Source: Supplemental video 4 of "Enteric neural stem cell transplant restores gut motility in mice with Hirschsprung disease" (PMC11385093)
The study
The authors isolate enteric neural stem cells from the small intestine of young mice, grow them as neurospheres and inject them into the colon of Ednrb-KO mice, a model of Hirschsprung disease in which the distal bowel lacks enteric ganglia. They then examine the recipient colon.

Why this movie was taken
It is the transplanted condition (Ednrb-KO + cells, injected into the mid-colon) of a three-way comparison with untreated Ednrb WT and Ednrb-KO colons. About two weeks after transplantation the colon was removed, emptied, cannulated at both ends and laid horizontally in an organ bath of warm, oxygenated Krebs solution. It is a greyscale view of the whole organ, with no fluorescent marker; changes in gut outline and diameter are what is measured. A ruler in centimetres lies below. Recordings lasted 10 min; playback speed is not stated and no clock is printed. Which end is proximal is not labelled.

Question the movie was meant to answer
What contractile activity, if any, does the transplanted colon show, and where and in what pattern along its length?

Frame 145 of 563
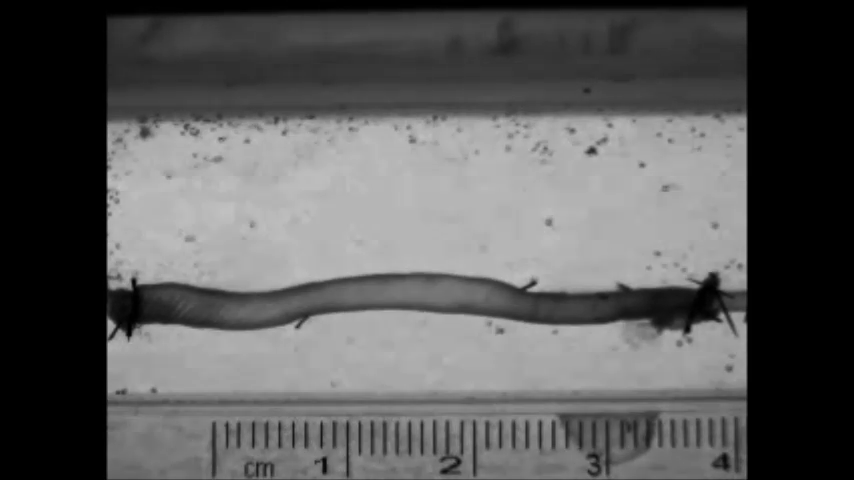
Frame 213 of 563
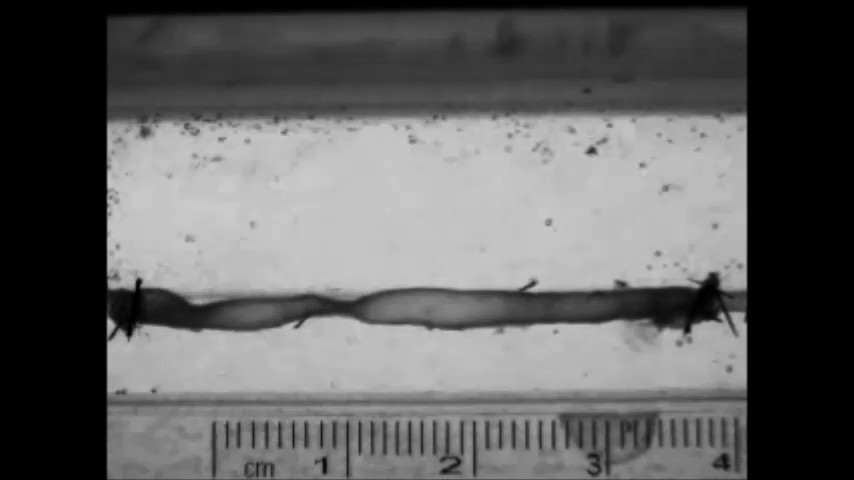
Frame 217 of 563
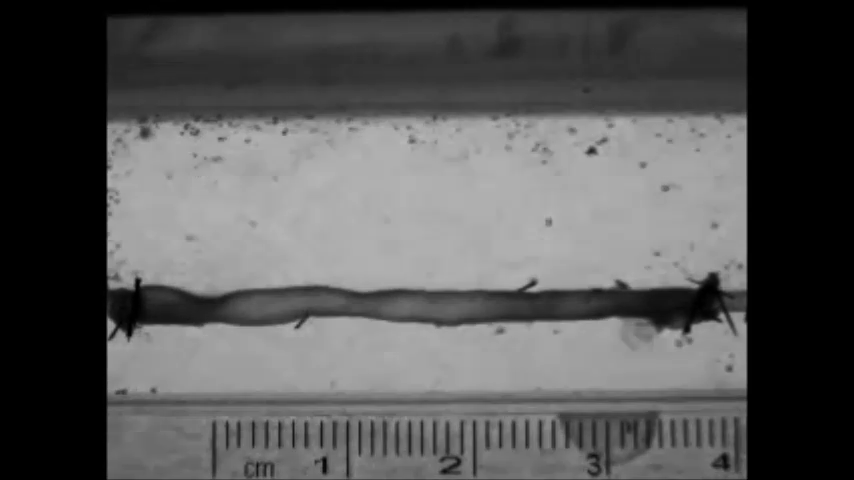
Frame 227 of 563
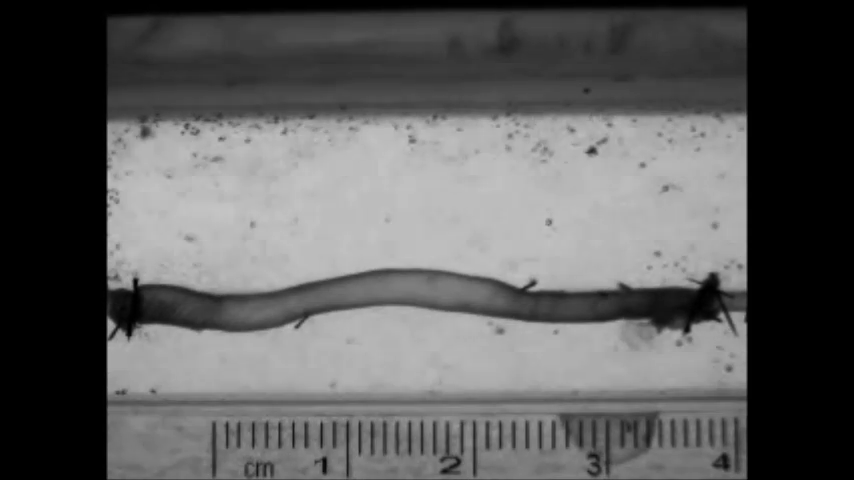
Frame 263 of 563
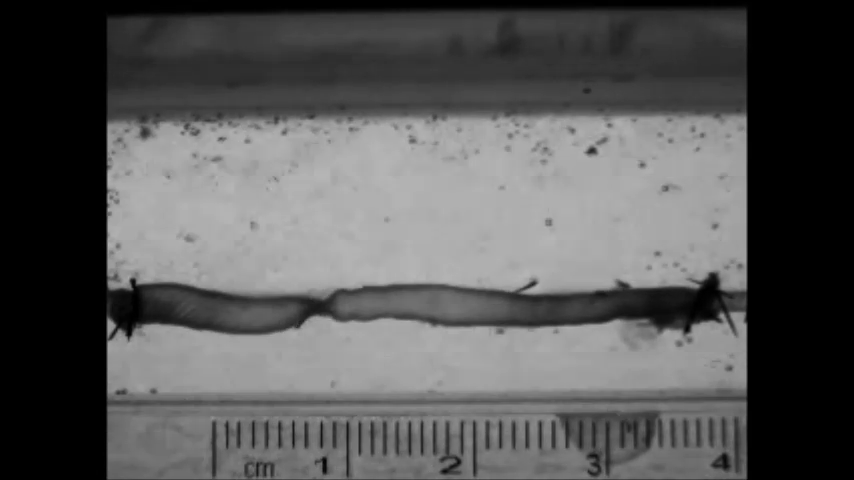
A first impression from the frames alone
Eight waves lose force in the same stretch, although its circular muscle can squeeze hard. All eight travelling rings weaken and fade within roughly the same few millimetres of mid-colon, often loosening nearly in place (217-222, 402-404, 439-442, 506-511). Yet a ring that starts in the mid-colon narrows this wall to about 1.6 mm and reaches nearly 7 mm past the tag at 546-549. Muscle weakness alone therefore explains the failure poorly. Inference: neural or pacemaker drive is lost there, for instance at a transition zone, at a graft edge or where ganglia thin out. Load from fluid ahead is an alternative.

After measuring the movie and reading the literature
Eight colon waves weaken, not stop, mid-colon
In the one film of a transplanted Hirschsprung-model mouse colon, 8 of 8 travelling squeezes lose most of their force within about 11 mm past a wall tag yet continue faintly for some 5 mm more, and the published diameter map most likely misreads the pale gut at that spot as narrow.

No test that could name the cause (staining in register, tetrodotoxin, changed filling pressure) can be run on this film, and there is only one transplanted colon. What follows is a description with a ranked guess.

A travelling ring moves content only while it keeps its force. Diameter maps show that 8 of 8 waves narrow the gut by 33-38% within about 6 mm past the tag, by 12-27% at 8.3 mm and by 4-20% at 10.6 mm. Three outline thresholds agree. In the wild-type film 0 of 6 travelling waves show a lasting fade.

Three parts of the first reading change. The waves do not end there: all eight continue as 7-18% narrowing at 13.7 mm and 9-18% at 15.2 mm. The late mid-colon ring does not prove that the failing wall can squeeze: it holds 29% at 8.3 mm but 3% at 10.6 mm, so muscle weakness beyond about 9 mm remains possible. And the fade is not equal among waves. Five accompanied by proximal contraction keep 4-9% at 10.6 mm, three without it 17-20% (P=0.036, post hoc). This split is weak: the groups overlap at 8.3, 13.7 and 15.2 mm, and group is partly confounded with time.

Why the loss? Poor drive in host aganglionic or sparsely grafted gut is the likeliest base (about 50%, inferred). The authors report a large aganglionic mid-distal area and partial propagation. In the untreated mutant film 2 of 2 contractions also collapse in mid-to-distal gut, though by stalling behind a bulge. Against a simple neural edge, narrowing partly recovers at 13.7 mm in 5 of 5 coupled waves. Fluid load could cause such a dip, but diameter ahead of the ring did not predict residual narrowing, and estimated volume ahead was below baseline in every wave. Load is therefore neither shown nor excluded.

The source paper's Fig. 6A evidently plots this film. It shows a permanently 'narrow' red band in the fade zone, where the outline is 3.0-3.2 mm wide at rest. Counting only dark pixels recreates the band because the lumen is pale; following the outline removes it. The published panel is most likely wrong about diameter in that stretch and should not be used to judge contraction there. The authors' threshold is unknown, and other panels were not tested.

Partial propagation is already in the paper. What is added is the amplitude profile, the faint continuation and the likely figure artefact. Supplement pages 2 and 4 remain unopened because calls ran out.

A decisive test would stain this colon in register with the tags and repeat the waves with an open outlet and with the proximal colon removed.

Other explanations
1. Fluid load or closed outlet (~25%). For: pale bulge ahead of rings; dip lies where gut is widest; in the pressure set-up the distal end leads to a transducer (whether this film used it is not stated outright). Against: diameter ahead did not predict residual narrowing (Spearman -0.19, -0.55, -0.36; P 0.63, 0.13, 0.34 at three thresholds; group comparison P 1.0, 0.30, 1.0); estimated volume ahead (x=400-610) was below, not above, baseline in all waves as the ring passed 3.7 mm (-2 to -11%). Pixel size 0.08 mm limits both.
2. Weak or stiff distal muscle (~20%). For: nothing beyond ~10 mm narrows strongly. Against: paper reports ACh responses in all groups, other tissue; the related Ednrb paper finds stiffness in proximal colon.
3. Outline artefact of pale, bowed wall (<5%). Against: three thresholds and raw frames.
4. Time drift or chance for the two-group split: not excluded. Four of five coupled waves come after all three uncoupled ones; only wave 214 before 266 speaks against drift.
5. Descending inhibition from proximal contraction: untested.

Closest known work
Nearest: PMC11385093 (opened), the source: same film, reports partial propagation and residual aganglionosis. Left as new: the amplitude profile, the faint continuation, and the likely artefact in Fig. 6A; the split by proximal contraction is only tentative. PMC3997013 (passages read): rabbit colon, closed preparation, propagation driven by distension; no graft. PMC4021129 (passages read): empty mouse colons show CMMCs of reduced extent, restored by mechanical stimulation; no place of failure. PMC13460888 (passages read): Ednrb-null proximal colon stiffer; no waves. PMC9801298 (passages read): Schwann-cell graft, no colonic motility recovery shown. PMC8355373 and PMC7040375: abstracts only, mouse colon synchrony and pressure-dependent CMCs. Limited open-access search.

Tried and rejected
Duplicate frames: none. Threshold artefact as cause of fade: rejected. Complete stop: rejected, 0 of 8. Distension ahead as predictor: not supported. Late ring as proof of strong muscle through the zone: rejected. Two-class split at every distance: rejected, holds only at 9.8-10.6 mm. Red band in Fig. 6A as real narrowing: rejected on this film.

